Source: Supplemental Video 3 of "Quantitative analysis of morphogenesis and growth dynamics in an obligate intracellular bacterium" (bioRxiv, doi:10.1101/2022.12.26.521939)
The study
The authors develop quantitative methods to study the cell wall, shape, division and growth of Rickettsia parkeri, a bacterium that grows freely in the cytoplasm of host cells, including an imaging-based growth assay in a plate reader.

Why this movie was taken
It is the phase-contrast channel of the growth assay; the GFP channel is a separate movie. Human lung epithelial A549 cells were infected with R. parkeri producing the cytoplasmic green protein AausFP1 (GFPAa), at an MOI of 0.5-1.2, about 24 h before imaging, and kept at 33 °C and 5% CO2. Single greyscale panel, no fluorescence shown. 20x objective; according to the methods, images are stitched, background-flattened and focus-stacked from several slices. The printed clock (h:min:s) runs from 0:00:00 to about 96:00; the paper states imaging every 3 h for about 55 h, so the frame interval here is unsure. Scale bar 100 µm.

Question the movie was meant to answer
What do the host cell layer and individual host cells look like over time while the bacterial population is being followed?

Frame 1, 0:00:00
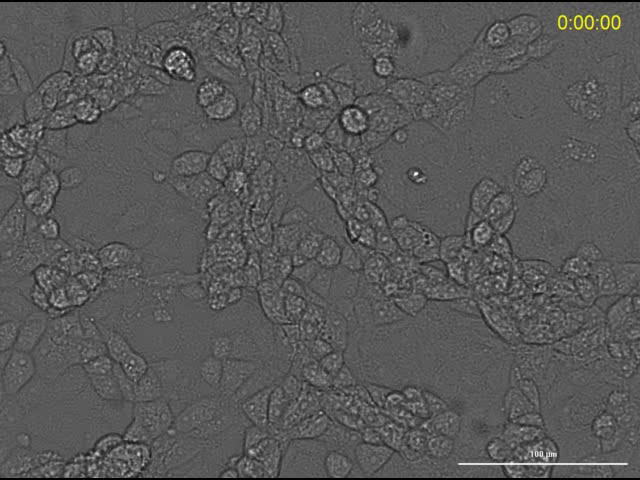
A549 cells, an alveolar epithelial line, are serving here as living incubators for *Rickettsia parkeri*. From other work, this bacterium enters host cells, escapes the vacuole, draws nutrients from the cytoplasm, and uses actin-based motility to spread from cell to cell. Because it grows only inside host cells, the number and health of those cells set how much niche it has. The experiment follows whether the epithelium keeps growing, holds together or breaks down as the bacteria multiply. Contrast here comes from cell thickness and refractive index, and rods about a micrometre long cannot be picked out, so this channel reports host condition, not bacterial load.

About a day after infection, the epithelium is alive-looking but patchy. Cells cling together in cords and mounded islands around wide cell-free gaps, leaving room to spread or divide. Many cells at the cord edges keep smooth, intact outlines, while the thicker mounds look granular, probably because cells overlap. A few isolated, strongly refractile round cells could be mitotic or dying; one still image cannot separate these. The small, shrunken bright body in a gap is more likely dead. Some granular, weakly outlined cells in the gaps may be thinly spread or deteriorating. None of this can yet be attributed to infection.

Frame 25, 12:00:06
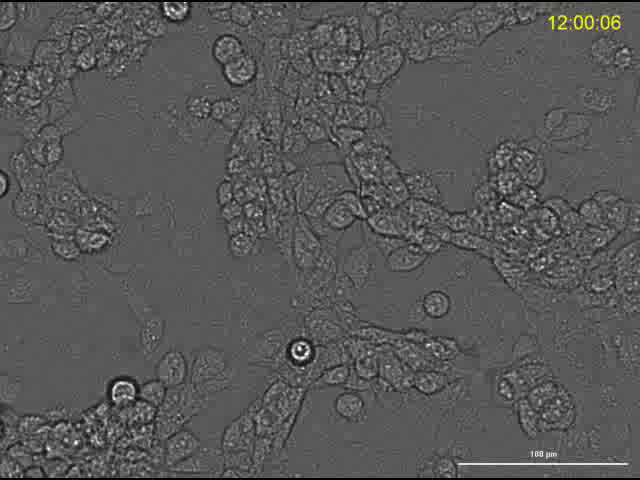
The epithelium is retracting into thicker clusters instead of filling its gaps. Over 12 hours the strand joining the central cord to the lower island thins to a few flat cells, and spread cells on the gap at the left become sparse, while the cluster on the right-hand cord becomes a granular mound. Because the whole view shifts early on, I judge this from neighbouring cells. Probably cell-cell adhesion and actomyosin tension are outpacing grip on the substrate, with some cell loss.

Time now helps with the round cells. One in the gap below the right-hand cord is round by 6 hours and still round at 12; mitotic rounding usually lasts an hour or so, so it is more likely arrested, weakly attached or dying. Beside the lower island, a ragged, bleb-like cell at 6 hours is followed by a compact refractile sphere, suggesting death. Infection could contribute, but so could crowding or culture stress; without uninfected cells, this channel cannot say.

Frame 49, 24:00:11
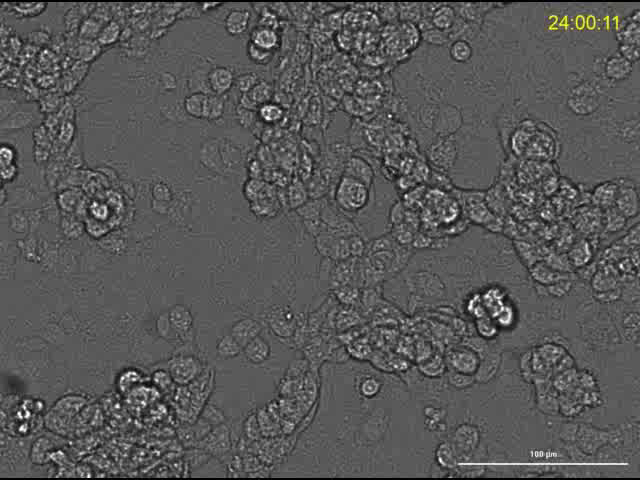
The epithelium keeps drawing together while cells at its margins die or detach. The cord bridging to the right-hand mound shortens to a narrow neck, with granular clumps at both ends and smooth, inward-curving edges, as expected if contractile cells pull on a junction with little substrate anchorage. The strand to the lower island still holds, so retraction has not severed the network.

The round cell in the gap below that cord turns granular with bright specks by 15 hours and is a remnant by 18, which supports death over mitosis. The rounded pair beside the upper central cord becomes a lobed, beaded cluster from 15 to 21 hours, but two compact refractile bodies lie near its place at 24, so apoptotic breakup is only one reading; rounded cells regrouping is another. The refractile sphere beside the lower island is gone by 21 hours, probably detached. A bright lobed clump appears near that island between 21 and 24 hours; with three hours between images, it could have formed there or drifted in. Bacterial burden may contribute, but most clustered cells remain attached.

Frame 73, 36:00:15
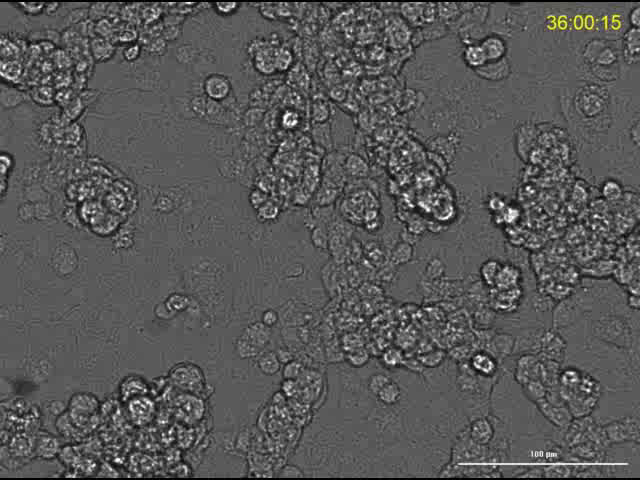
The epithelial network now breaks. The neck bridging the central cord to the right-hand mound is drawn into a thin string of cells by 27 to 30 hours and is severed by 33. Both ends pull back: the cord tip becomes a compact, rounded mass, and a rounded cell left on the mound's edge is bright and lobed by 36 hours, probably blebbing and dying. This supports tension across a weakly anchored junction, though death of a bridge cell could have triggered the break. The left-hand strand also thins, leaving its lower cluster nearly isolated.

Damage is no longer confined to margins. The large, smooth cell within the central cord stays round through 33 hours, then turns granular and lobed, while many mound cells lose distinct outlines. Advancing infection is plausible but unproven here. Fewer contacts would probably restrict bacterial cell-to-cell spread.

The lobed clump near the lower island keeps shifting and reshaping, so it is probably loosely attached, making drift-in more plausible.

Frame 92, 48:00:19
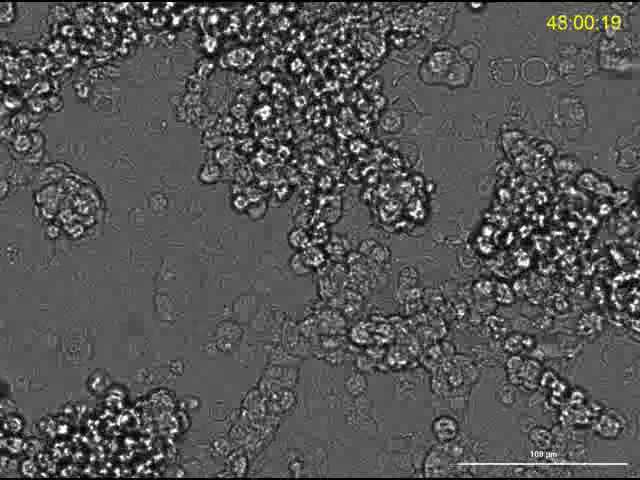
The epithelium shifts from a thinning sheet to heaped, rounded cells, roughly 72 hours after infection. Cells in the right-hand and lower-left mounds turn strongly refractile from about 42 hours, and the central cord follows mostly between 45 and 48 hours, when its two limbs close the gap between them. Flatter cells elsewhere stay low in contrast, so a focus change is unlikely to explain all of it. Cells are probably losing substrate grip, rounding and piling up. Bacteria cannot be seen here, but the companion GFP movie lines up with this field: at 42 hours GFPAa is strongest in the same two mounds, about half as strong in the cord, and near gap level in the left-hand cluster. The change therefore follows bacterial load in space, although thick clusters also give more signal and correlation does not prove cause.

The strand to the lower island is now a narrow chain with rounded cells, while the left-hand cluster stands alone. Not all contact is lost: the lobed clump touches the lower island by 39 hours and bridges most of the way to the right-hand mound by 45. Its smoother, flatter outlines suggest some viable, reattaching cells, so my "loosely attached" reading was incomplete. It carried far more GFPAa signal than the island from 33 hours, so it could bring bacteria to new neighbours.

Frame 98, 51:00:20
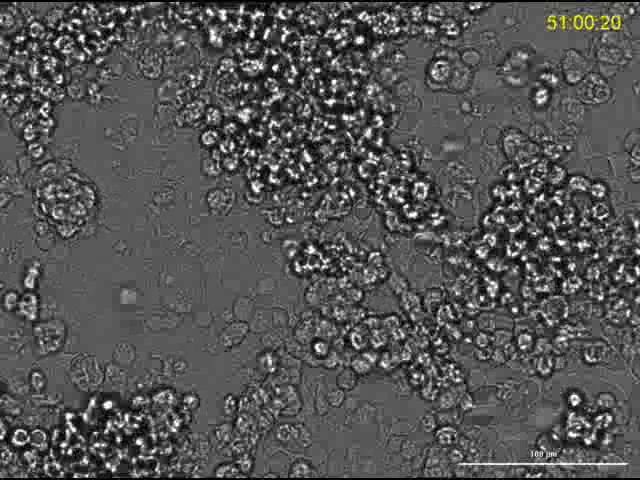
The epithelium is now behaving less like a contracting sheet and more like loose heaps of rounded cells. Within one three-hour step, the chain from the central cord to the lower island parts: the cord keeps a blunt edge, and a refractile clump is left on the island. Meanwhile the cord's right-hand tip lengthens and almost meets the right-hand mound, and the refractile chain below that mound gives way to a separate clump. The isolated left-hand cluster and the paired cells in the upper right gap hold position, so these are real movements of poorly anchored cells.

Cells in the right-hand mound now look like separate round bodies, and new rounded cells lie in gaps that were nearly empty. That weakens the case for compaction alone and favours failing cell-cell and substrate adhesion, probably with death and shedding. Infection may drive this, but the renewed near-contact probably reflects slumping or drift rather than healing.

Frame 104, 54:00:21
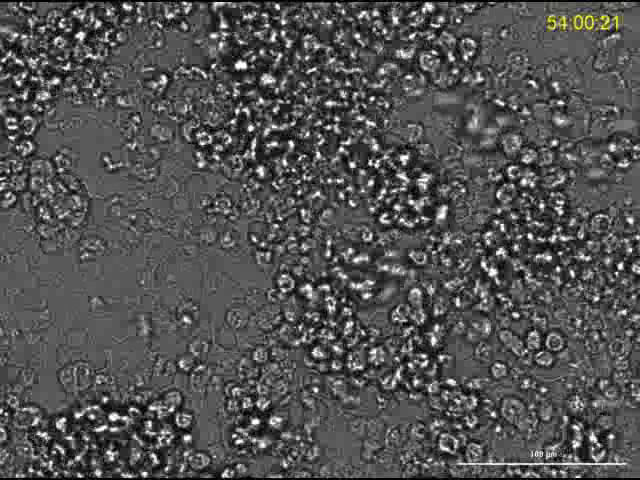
The epithelium is now coming apart cell by cell, the fastest loss of cohesion so far. Within three hours the right-hand mound loses its firm edge and thins out, and many single round cells and small fragments lie in the gaps around it. The paired cells in the upper right gap are surrounded by newly arrived round bodies, and only one similar rimmed cell can be made out near their spot. Several blurred bodies there and below the cord tip are probably cells lifted off the substrate or drifting during acquisition. The left-hand cluster flattens and frays, while the lower-left mound still holds together.

The central cord stays densely refractile, but its cell bodies are harder to tell apart, from fragmentation or from overlap and movement; its tip stays a blunt refractile clump short of the mound, so the near-contact did not become a bridge. Lower-island cells become more refractile, probably rounding late. Widespread host death is now likelier, and lysis would cost *Rickettsia* its niche, but a disturbance of loosely attached cells could also scatter them this abruptly.

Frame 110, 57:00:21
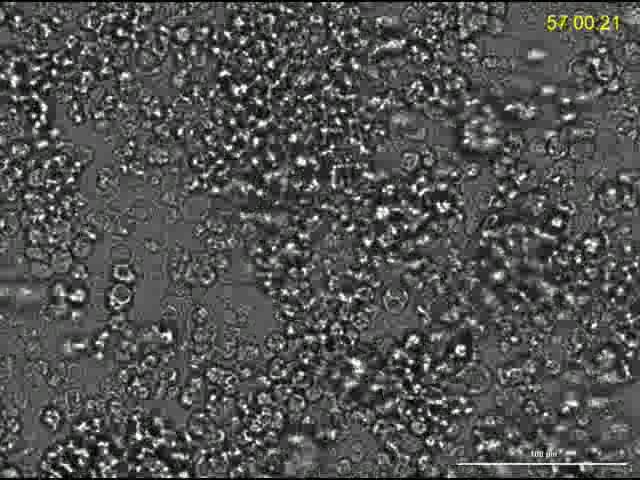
The epithelium has largely lost its architecture of islands and gaps, becoming a scatter of loose, rounded cells. In one three-hour step, the lower-left mound, still coherent at 54 hours, loosens and breaks up at its edges, the central cord spreads without a firm border, and rounded cells and clumps settle in the formerly open left-hand gap. Cell division could not plausibly fill that gap so fast; detached cells have probably been carried in by medium flow or plate movement. Streaked bodies in several gaps fit cells drifting during acquisition.

Loose cells now lie between the cord and lower island, but this looks like settling, not renewed adhesion. Few individual cells can be matched across the step, so I cannot say which died. Many bodies are small and granular, consistent with shrinkage or fragmentation, while some keep clear round outlines. Drifting hosts would carry their bacteria along, so a local change in GFPAa from here on need not mean bacterial growth or loss.

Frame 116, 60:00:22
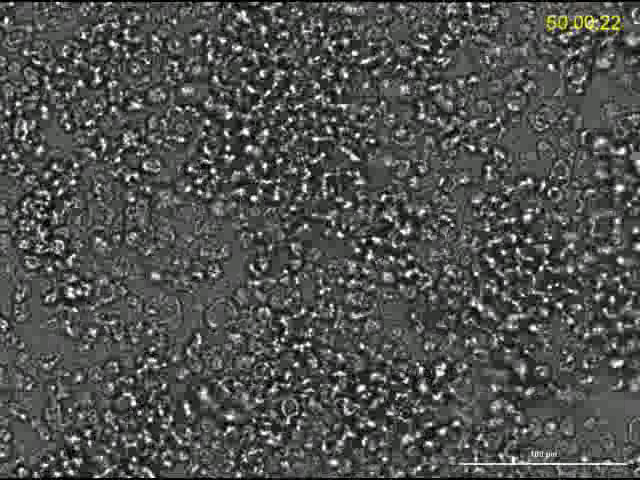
The host population is now a nearly continuous litter of loose bodies, as expected when dead and dying cells collapse and settle rather than when an epithelium regrows. Within one three-hour step, the left-hand gap between the cord and the left cluster fills with pale, thin-rimmed bodies, and the ring-like pair of cells that stood there can no longer be found. The large refractile cell at the lower island's edge is also gone from its place, by lysis or drift. Fewer bodies are streaked, so much of the floating material has probably settled.

The pale outlines, including a few large faint rings beside that gap, suggest ghosts that have lost cytoplasm through leaky membranes; slight defocus could also weaken contrast. Denser patches persist where the central cord and right-hand mound stood, and many bodies inside them keep the arrangement they had three hours earlier, so settling starts in the heaps while the gaps are still being reshuffled. If lysis is this widespread, bacteria would be released with few intact hosts to enter, and remaining GFPAa would not necessarily report active growth.

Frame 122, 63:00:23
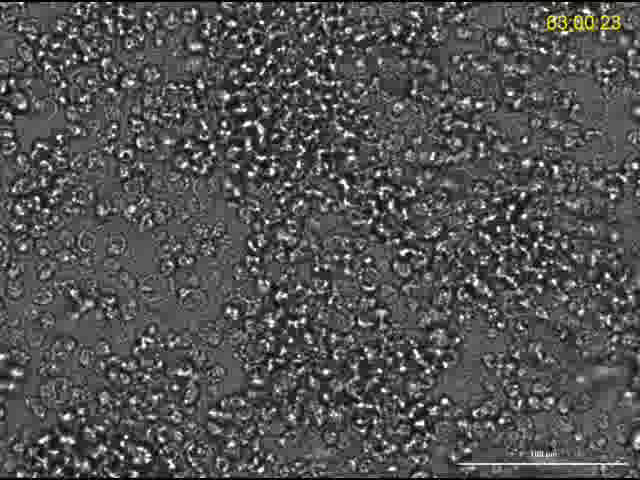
The dead or dying host population is settling in its heaps while its loose bodies are still being rearranged. Over three hours, after a shared shift of the view, most bodies in the central heap and the right-hand mound keep their places, which supports the settling suggested at 60 hours. The crowded left-hand gap, by contrast, partly reopens, leaving separate pale rings on bare substrate; the dense remnant of the left cluster thins, and a new clear patch opens below the right-hand mound. Living cells would not clear areas this way, so unanchored bodies there are probably shifting with the medium or plate. Bodies packed against one another seem to hold better than single ones.

Many bodies are roughly 10 µm across by the scale bar, closer to shrunken whole cells than to small apoptotic fragments. Those spread out in the reopened gap keep thin rims and pale interiors, which favours leaky ghosts over defocus, since their outlines are fairly sharp. Refractile bodies still crowd the central cord's site, where some may retain cytoplasm; viability cannot be judged here.

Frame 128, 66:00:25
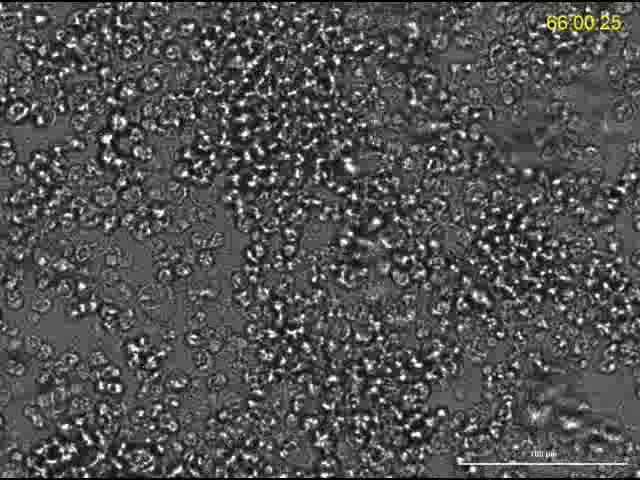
The dead or dying host population settles further, with far less reshuffling in the gaps than in the last step. Dense refractile heaps remain where the central cord and right-hand mound stood, and their individual bodies keep their places. The left-hand gap stays mostly open, and a large pale ring in it, roughly 20 µm across, remains near its earlier place, so holding now extends to single bodies. Many probably rest on the bottom or stick weakly to residual matrix and to one another. Others still move, as the upper right gap widens and blurred, streaked bodies appear below the right-hand mound.

Around the upper left, more bodies stand apart as round rims with granular interiors, the largest roughly 15 µm across. They resemble detached whole cells or collapsed corpses, though slightly different focus could sharpen their rims. No cell visibly flattens or spreads, so there is no sign of epithelial recovery. Any intact hosts remaining would be isolated niches for *Rickettsia*, with cell-to-cell spread probably limited.

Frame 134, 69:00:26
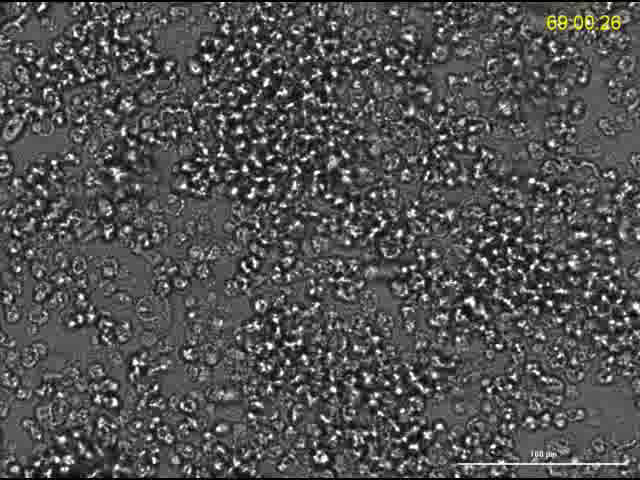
The dead or dying host population is settling further, and more of it now holds its arrangement. In the left-hand gap, the large pale ring and the small clumps around it keep their relative positions over three hours. Their slight common displacement is shared by the right-hand mound, so it is a shift of the view rather than cell migration. This strengthens the 66-hour reading that many bodies rest on, or stick weakly to, the bottom.

Movement is now mostly local. The blurred material below the right-hand mound has given way to a loose arc of sharply outlined round bodies, and scattered bodies occupy part of the upper right gap, probably newly settled or drifted in. A clear channel opens between the upper-left bodies and the central heap, which stays crowded and refractile, perhaps because corpses stick together or some cells remain intact.

I see no convincing spreading or renewed sheet, so the epithelium is not recovering. Stable position says nothing about viability, or whether *Rickettsia* still has usable cytoplasm.

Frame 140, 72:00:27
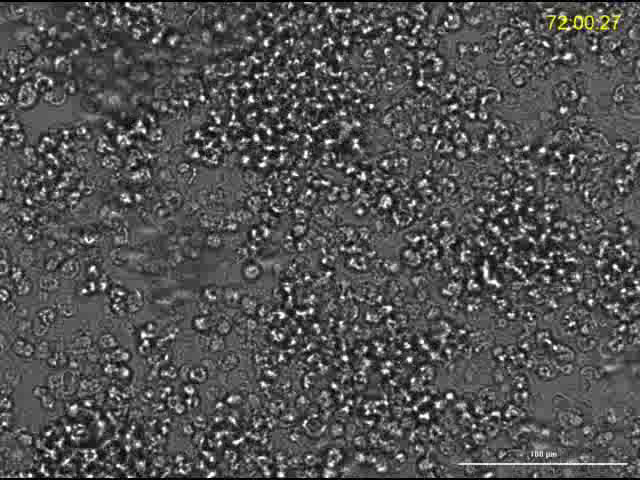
The dead or dying host population keeps its pattern, while suspended material passes over part of it. The central heap, the right-hand mound and the small clumps in the left-hand gap share one displacement over three hours, so the view moved rather than the cells; within both heaps nearly every bright body is where it was, with no clear loss of contrast. Against that shift, blurred, streaked material covers the upper-left group and the left-hand gap, where the large pale ring can no longer be made out. These are probably loose bodies drifting above the layer during acquisition. Since sharp bodies at the edge of the blur keep their places, the settled layer may simply be hidden there rather than lifted.

Near the streaks, a smooth, round body with a distinct rim now stands alone. It may be a detached cell with an intact membrane, but shape cannot establish viability. In the lower right, a row of round bodies has left its place, baring substrate beside thin, curved outlines that may be membrane remnants, so single bodies at the heap's margin are the least firmly held. No cell visibly respreads, so the *Rickettsia* niche shows no recovery.

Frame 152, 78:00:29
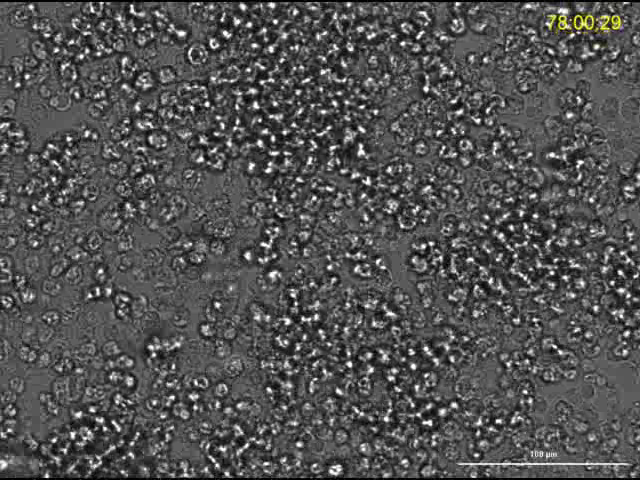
The dead or dying host population stays in place, while loose clumps still drift above or among it. Over six hours the central heap, the right-hand mound and the small clumps in the left-hand gap keep their pattern. The streaks over that gap and the blur at the upper left clear by 75 hours, uncovering the same round bodies, in the same places, that lay there at 69. The material at 72 hours was therefore passing over a settled layer that was never lifted. A blurred clump below the right-hand mound at 75 hours is gone by 78, and a well-rimmed ring appears left of the central heap at 78, so some bodies are still mobile.

The smooth, rimmed body near the earlier streaks is lost by 75 hours, with a refractile clump close to its site. It may have drifted, collapsed or been covered, so it gives no evidence of a surviving host. Faint, pale discs at the far upper right resemble emptied ghosts. No cells spread or rebuild a sheet, so usable *Rickettsia* niche shows no visible recovery.

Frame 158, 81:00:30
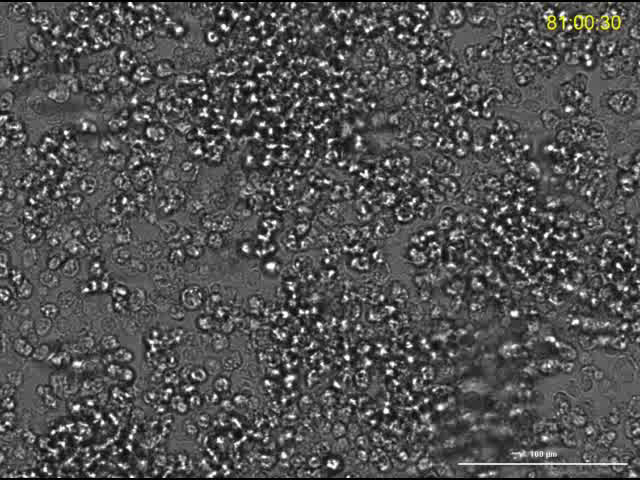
The dead or dying host population remains a weakly held layer of corpses, with loose aggregates still moving over it. The central heap, right-hand mound and small refractile clumps in the left-hand gap keep their pattern over three hours. Beside the lower heap, however, a blurred patch tens of micrometres wide now hides round bodies that were sharp at 78 hours. Cells right next to it stay crisp, so this is probably a raft of detached cells, suspended or drifting during focus-stacking, rather than cells dissolving in place. Smaller streaks at the upper left and beside both heaps suggest more loose material.

The well-rimmed ring left of the central heap is gone after a single image, leaving only faint pale outlines, while another ring appears in the left-hand gap. At the far upper right, a granular round body about 16 µm across lies where the pale discs were; since an emptied ghost would not regain contents, it probably drifted over them. Such bodies are whole-cell sized and still free to move. No cell respreads, so usable *Rickettsia* niche shows no visible recovery.

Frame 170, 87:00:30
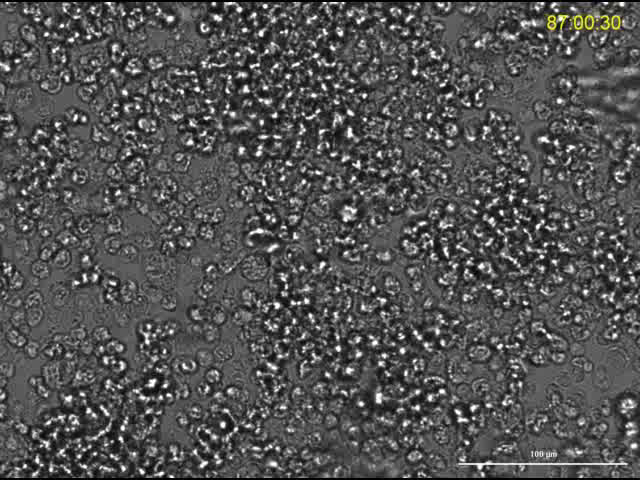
The dead or dying host population remains a weakly held settled layer, with loose aggregates passing over it. The blurred patch beside the lower heap clears by 84 hours to show crisp, separate bodies, and an oval body, a curved outline and a rimmed group there keep their arrangement to 87. This supports a drifting raft over corpses rather than dissolution in place. The granular body at the far upper right is also gone by 84 hours, and the two pale discs are seen again in their old places, which strengthens their reading as settled, emptied ghosts. Other streaks cross the lower right at 84 hours and the far upper right at 87.

The heaps keep their pattern apart from a small shared shift, but single bodies still come and go. The well-rimmed ring in the left-hand gap holds to 84 hours, now more granular, and is missing at 87. A granular disc roughly 15 µm across becomes distinct nearer the lower heap, over a faint ring visible there at 84; it could be the same body displaced, or another. A bright refractile clump also appears between the central heap and the right-hand mound at 87. No cell respreads, so the epithelium shows no recovery. Whether bacteria persist inside these remains cannot be read here.

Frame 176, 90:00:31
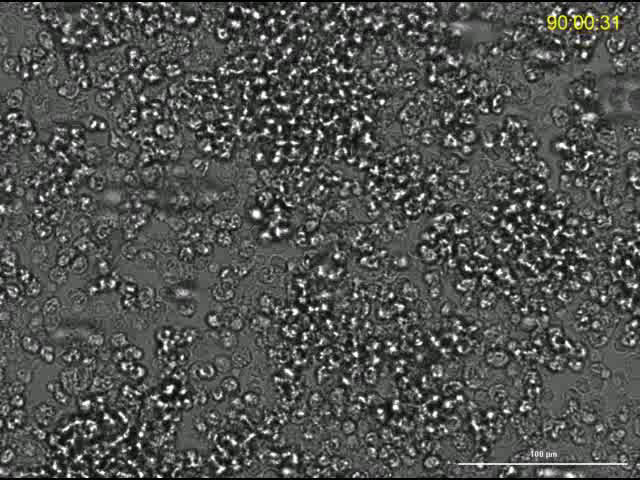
The dead or dying host layer still mostly rests in place while its weakly held parts regroup. After a small shift of the view, the right-hand mound, the small clumps in the left-hand gap, an oval body at the mound's lower edge and a rimmed ring above the lower-left heap all keep their relative positions over three hours.

The main changes lie below the central heap. The bright refractile clump that appeared between the heap and the right-hand mound at 87 hours is gone, and the settled bodies around it are undisturbed, so it had probably been resting on top of them. Below the heap's left side, an arched chain of refractile bodies draws into a compact knot about 10 µm nearer the heap and leaves a clear strip behind it, as expected of corpses stuck to one another but hardly to the bottom. The granular disc near the lower heap is no longer distinct, and only a pale ring like the one seen before it remains at its site, so it too offers no sign of a persisting host. New blurred streaks over the left-hand gap suggest material is still suspended.

No cell visibly respreads, so the *Rickettsia* niche shows no recovery.

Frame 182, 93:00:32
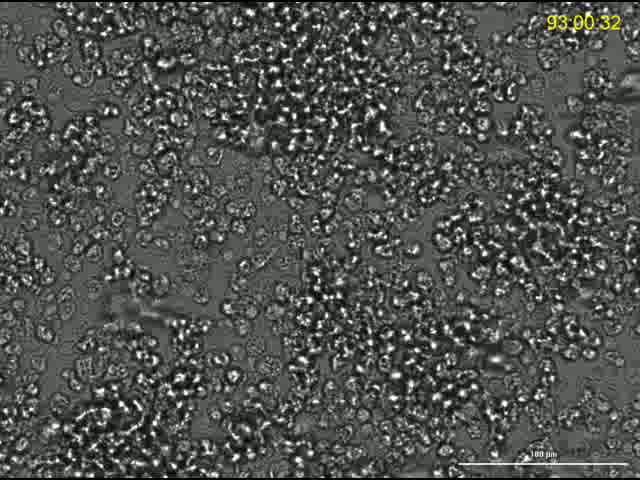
The dead or dying host population still rests mostly in place, with only its loosest material exchanging. After another small shift of the view, the central heap, right-hand mound, small clumps in the left-hand gap and oval body at the mound's lower edge keep their relative positions.

Local turnover continues. The bright clump just below the central heap's left side is no longer at its expected place, leaving paler, sparser ground; it was probably a weakly held aggregate that drifted off, though breakup is possible. Blurred streaks clear from the upper left-hand gap to show separate round bodies, while new ones appear above the lower-left heap and beside the oval body, so some aggregates remain suspended. A pale ring about 12 µm across becomes clearer below the central heap, where only a faint outline lay before. Better focus could explain it, so it is not evidence of a recovering cell.

No cells visibly respread. The intact, connected epithelium that *Rickettsia* needs for cell-to-cell spread has not returned, although bacterial survival remains unseen here.

